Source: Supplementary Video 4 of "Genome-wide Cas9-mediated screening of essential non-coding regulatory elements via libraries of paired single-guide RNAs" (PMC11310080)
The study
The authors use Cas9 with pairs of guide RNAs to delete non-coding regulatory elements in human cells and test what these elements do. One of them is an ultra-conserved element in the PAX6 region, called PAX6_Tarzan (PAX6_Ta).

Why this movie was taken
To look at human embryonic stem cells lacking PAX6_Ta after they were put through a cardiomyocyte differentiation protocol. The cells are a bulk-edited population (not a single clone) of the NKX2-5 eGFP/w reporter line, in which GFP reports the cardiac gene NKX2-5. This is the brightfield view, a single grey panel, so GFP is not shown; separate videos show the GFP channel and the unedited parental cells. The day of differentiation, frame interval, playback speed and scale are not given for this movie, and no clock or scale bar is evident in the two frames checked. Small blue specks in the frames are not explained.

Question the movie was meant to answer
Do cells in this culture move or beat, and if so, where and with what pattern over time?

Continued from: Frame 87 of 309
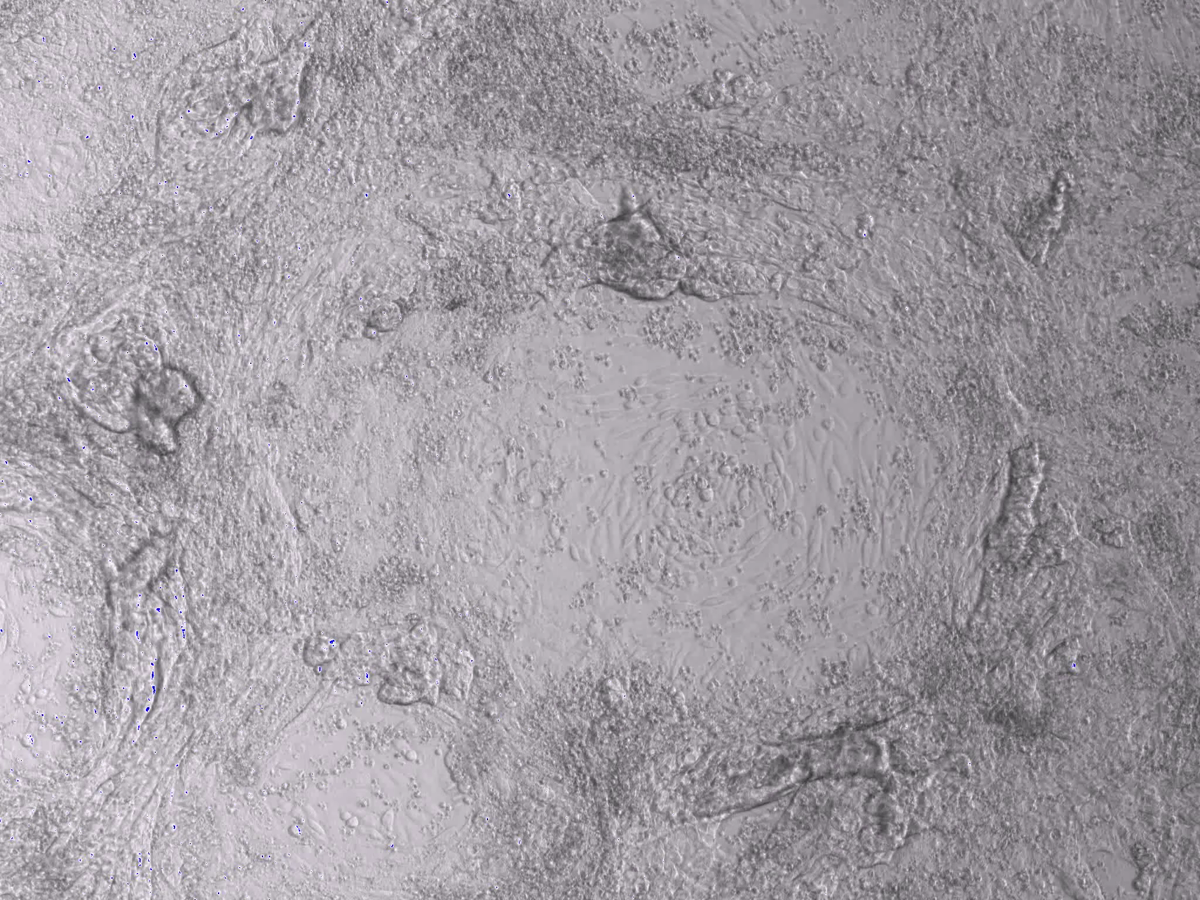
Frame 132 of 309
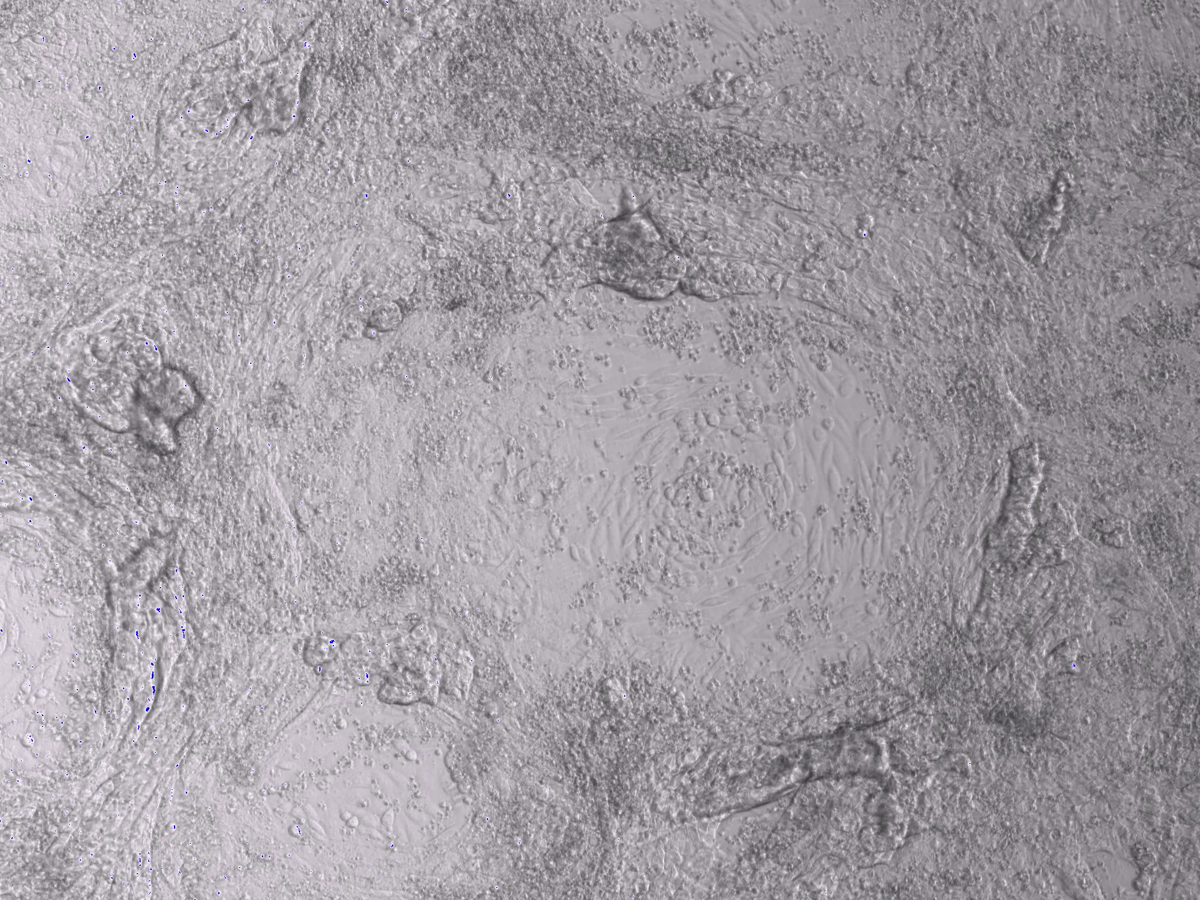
The culture stays mechanically quiet for another 45 frames. The elongated clump beside the clearing, the spindle-shaped cells fanning from its lower end and the branched aggregate below keep their shapes and spacing in every frame, and the paired and peaked clumps elsewhere are equally still. The quiet now spans nearly two cycles of the parental culture's beat, assuming similar frame rates, so a strong, regular rhythm of that kind is very unlikely in this field.

The spindle-shaped cells do not migrate. One bright granule in or on a cell in the central swirl has crept slightly since the start, against neighbours that hold still, which probably reflects slow transport or settling and shows that time is passing. Mesenchymal cells in culture usually crawl noticeably over hours, so the movie probably covers only seconds to minutes, a timescale suited to catching beats but too short for migration or remodelling. The lack of beating in the NKX2-5 reporter-positive clumps therefore probably reflects resting, unpaced or immature cells, but the view does not say which.

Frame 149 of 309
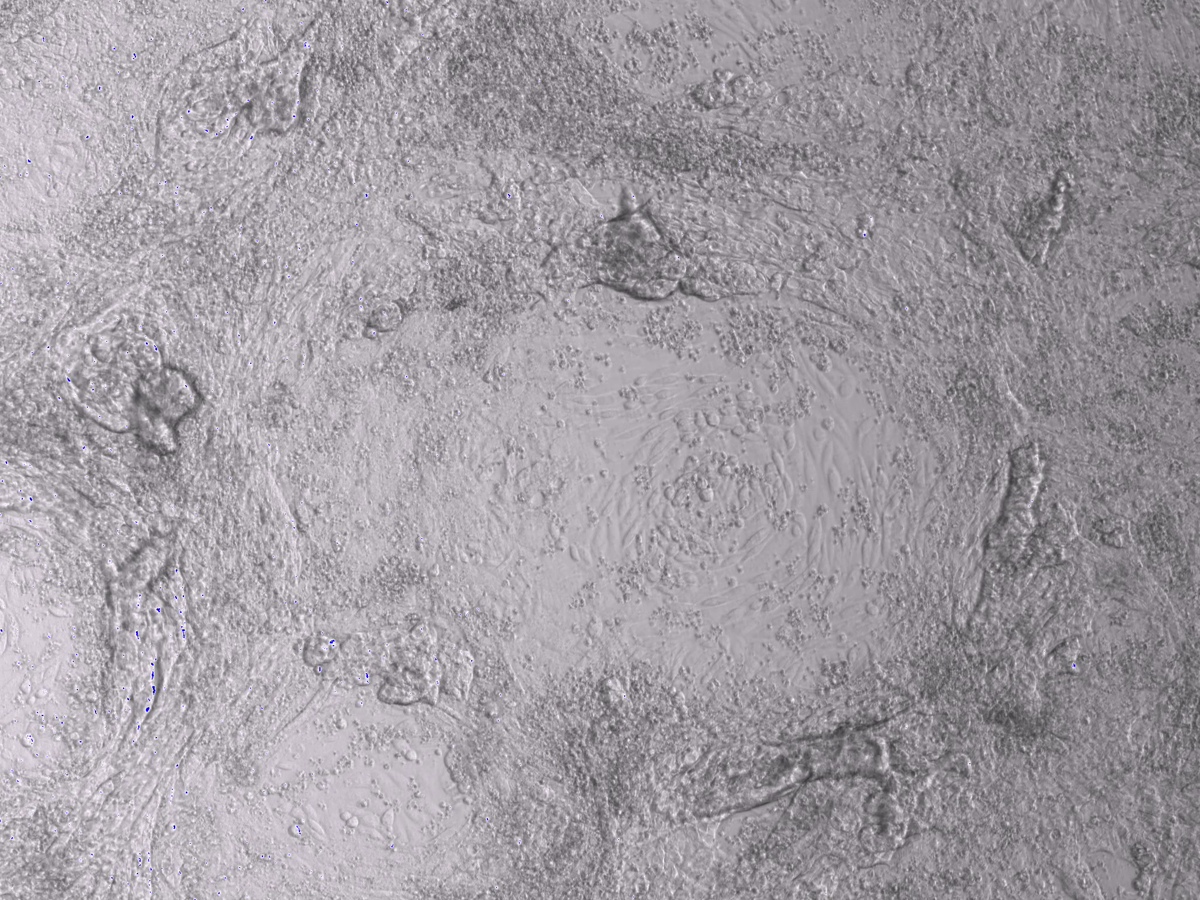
The culture stays mechanically quiet for another 17 frames. The fibrous bundle below the paired clumps keeps its width and curvature, the lobed aggregate at the edge of the lower clearing keeps its outline, and the fine strands between them neither tighten nor slacken in any frame. Because these strands appear to link several structures, a contraction in either one should have pulled on them, so neither a local beat nor one passed from one aggregate to the other is evident.

In the separate GFP recording both ends of this link carry the NKX2-5 reporter, and a thin reporter-positive process leaves the lobed aggregate toward the bundle. Cells that entered the cardiac programme therefore probably extend into the strands themselves, yet transmit no pull. Steady tension, probably from non-muscle actomyosin and matrix, still explains the shape, whether these cells are resting, uncoupled or without working sarcomeres.

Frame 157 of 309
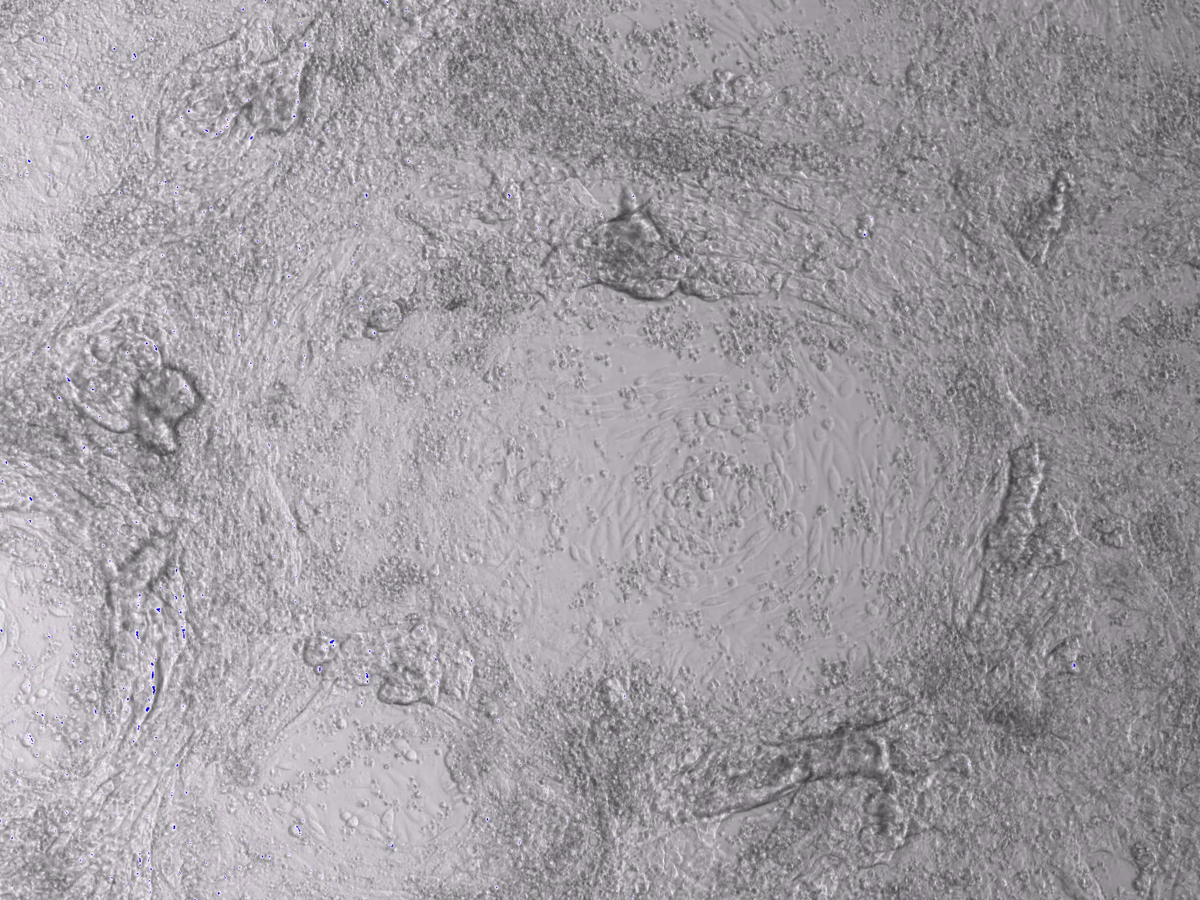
The culture stays mechanically quiet for these eight frames. The upright clump, the pale strand below it and the elongated clump at the edge of the clearing keep their outlines and spacing in every frame. The spindle-shaped cells lining the clearing and the loose round bodies resting on the layer are not displaced either. If cardiomyocytes in either clump had shortened, the strand and its neighbouring cells should have been pulled toward that clump.

Both clumps carry the NKX2-5 reporter in the separate GFP recording, so their stillness means that cells in the cardiac programme are not contracting visibly, rather than that none are present. The shape fits clumps held by steady tension, probably from non-muscle actomyosin and matrix.

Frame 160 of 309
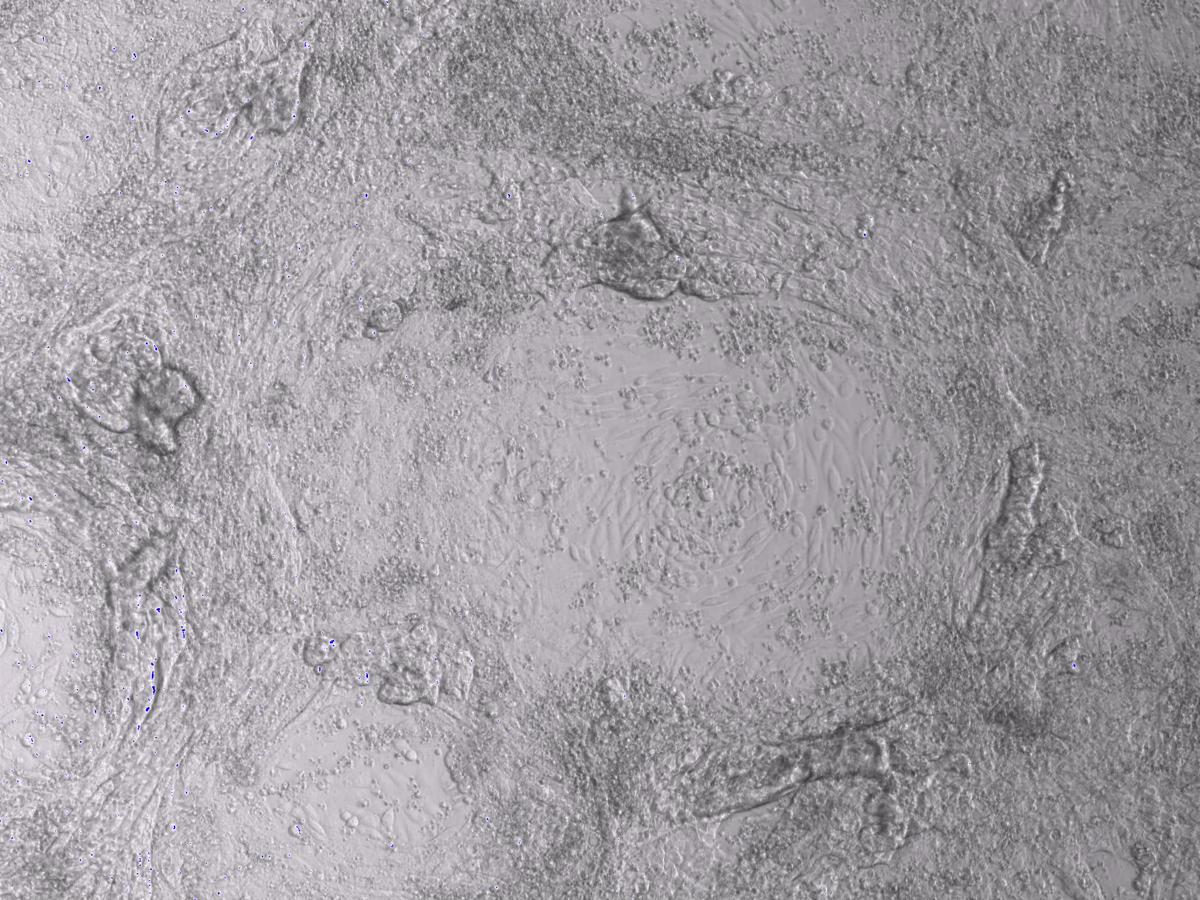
The culture stays mechanically quiet through these four consecutive frames. The upright clump, the pale strand below it and the top of the elongated clump keep their outlines and spacing, and the spindle-shaped cells bordering the clearing are not pulled toward either clump. Cardiomyocytes shortening inside one of these clumps should have tugged on this attached tissue and then let it recoil, and neither phase appears.

Four frames could lie within a pause between beats, so they add only slightly to the case that steady tension, probably from non-muscle actomyosin and matrix, holds these structures while the NKX2-5 reporter-positive cells in the clumps stay at rest.

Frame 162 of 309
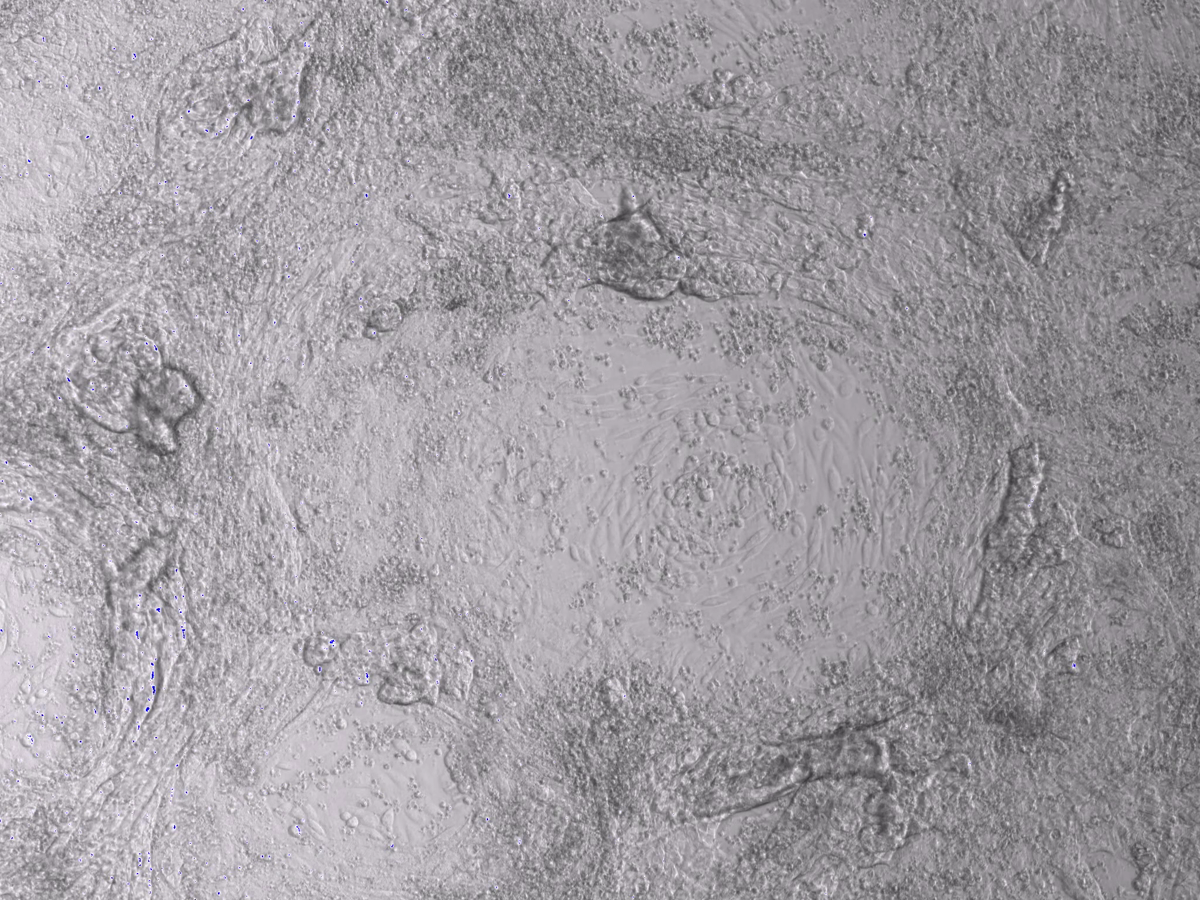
The culture did not visibly move across these three consecutive frames. The paired clumps, the fibrous bundle below them and the lobed aggregate at the edge of the lower clearing keep their outlines and spacing, and the thin strands running from that aggregate stay equally taut. Cardiomyocytes shortening in any of these structures should have drawn in the attached strands and spindle-shaped cells, and no such pull appears.

The stillness simply continues. The tissue is probably still held by steady, balanced tension, and twitches too weak to displace it visibly remain possible.

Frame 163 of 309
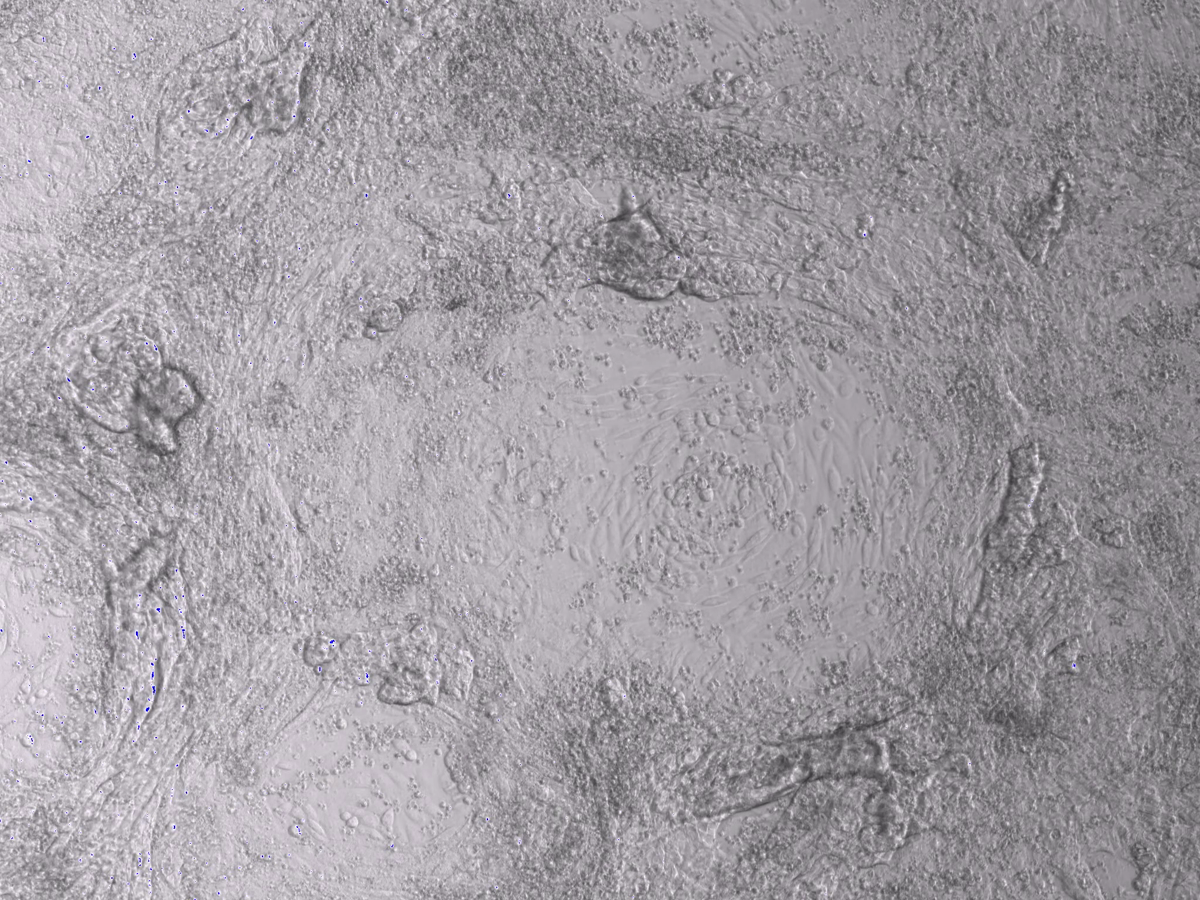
The culture did not visibly move over this one-frame step. The upright clump, the pale strand and the top of the elongated clump keep their outlines and spacing. The spindle-shaped cells that sweep from the peaked clump along the upper edge of the clearing are not pulled toward it. These cells lie in line with that clump's flank, so cardiomyocytes shortening inside it should have stretched or displaced them.

The peaked clump is among the brightest for the NKX2-5 reporter in the separate GFP recording, so it is one of the likeliest places for a beat, and it shows none. Twitches too weak to move the tissue remain possible.

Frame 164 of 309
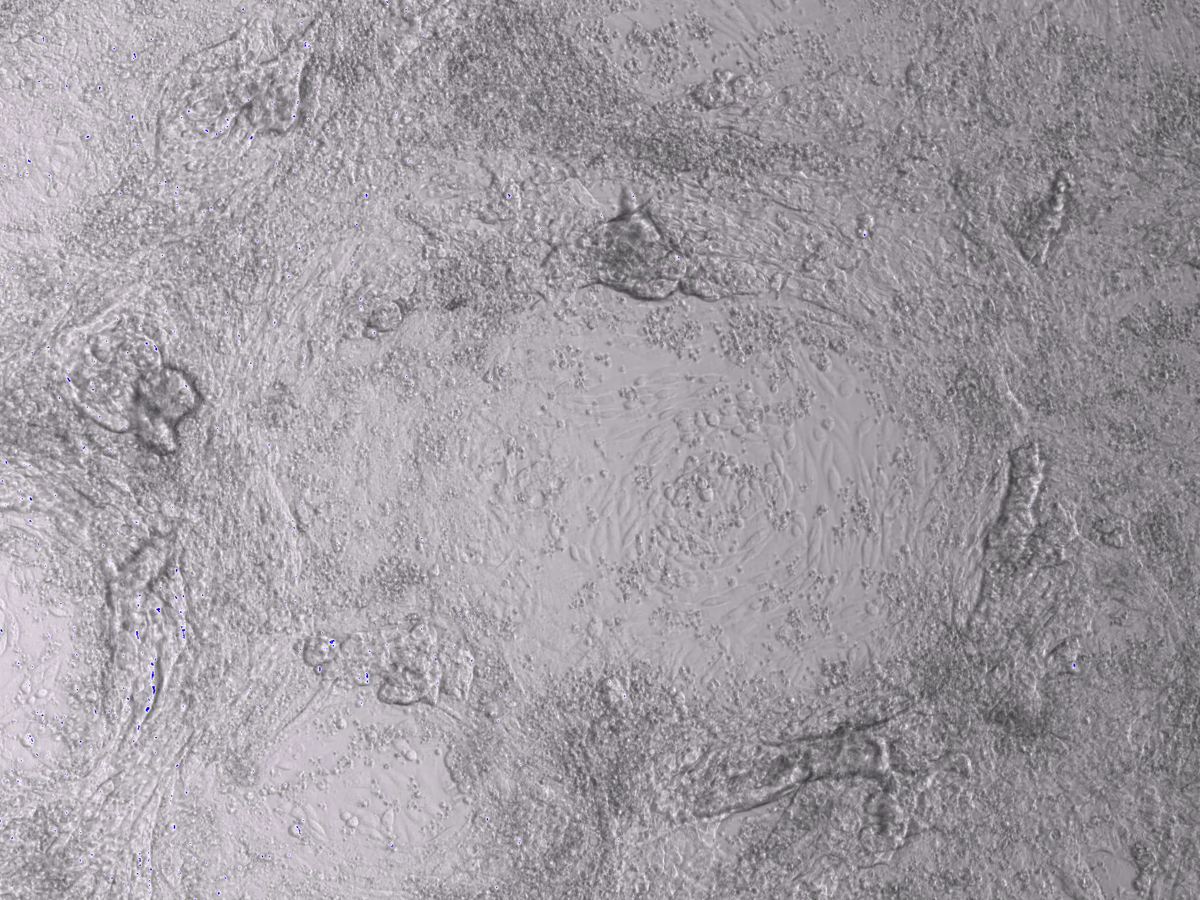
The culture did not visibly move over this one-frame step. The elongated clump beside the clearing, the spindle-shaped cells lying along its flank and the branched aggregate below keep their lengths and spacing, and the fine branching strand on the clump's outer side stays equally taut. That strand fans into the neighbouring layer, so cardiomyocytes shortening inside the clump should have pulled its branches inward, and they did not shift.

This still fits steady tension, probably from non-muscle actomyosin and matrix, around clump cells that have the NKX2-5 reporter on but are not contracting visibly.

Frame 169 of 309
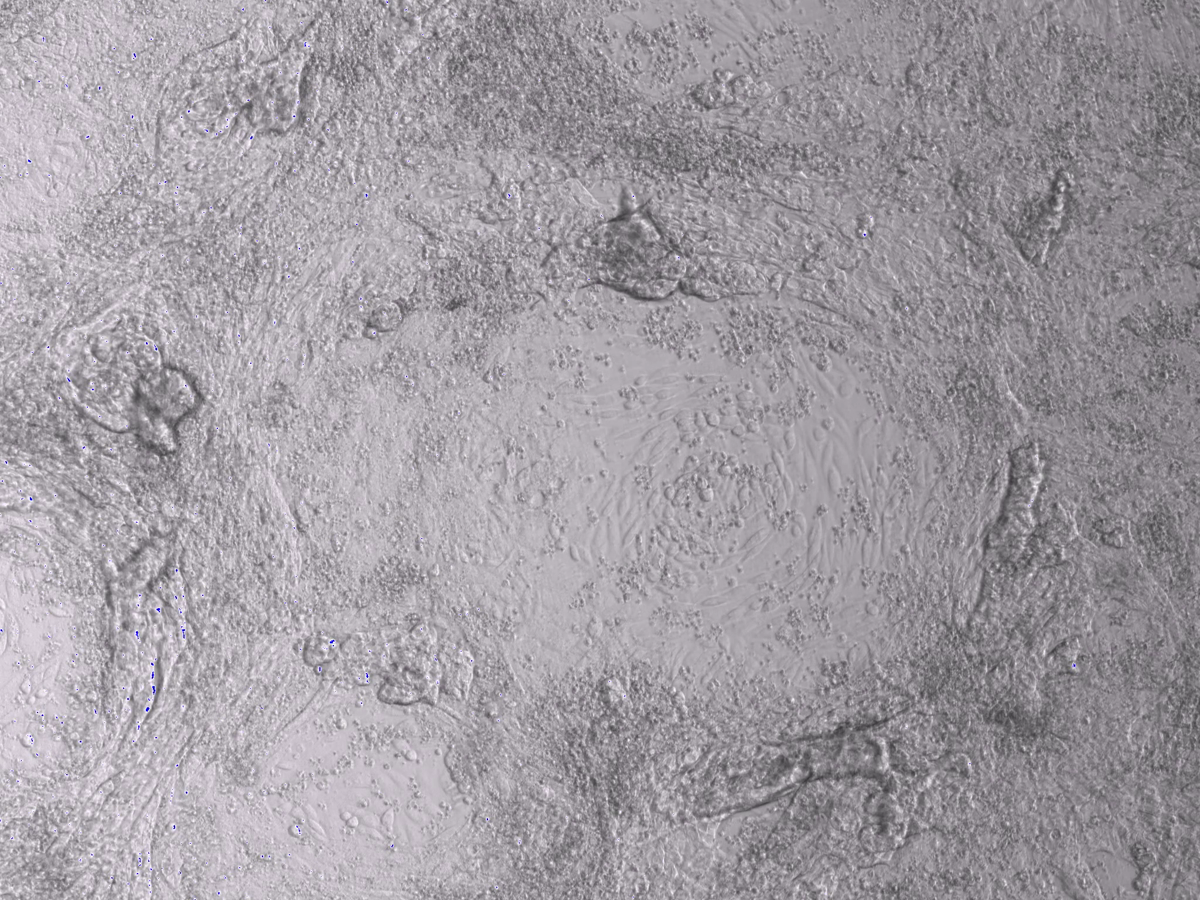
The culture stays mechanically quiet over these five frames. The elongated clump beside the clearing, the small dark fold of tissue below it and the branched aggregate keep their outlines and mutual spacing, and the layer of cells bridging them is neither stretched nor bunched. If cardiomyocytes in either larger structure had shortened, this bridging layer should have been drawn toward it, and in no frame was it.

In the separate GFP recording the NKX2-5 reporter extends from the elongated clump into part of this bridging layer, so a coupled beat would have had reporter-positive tissue to travel through. None is seen, which fits steady tension and leaves open whether the cells are resting, uncoupled or without working sarcomeres.

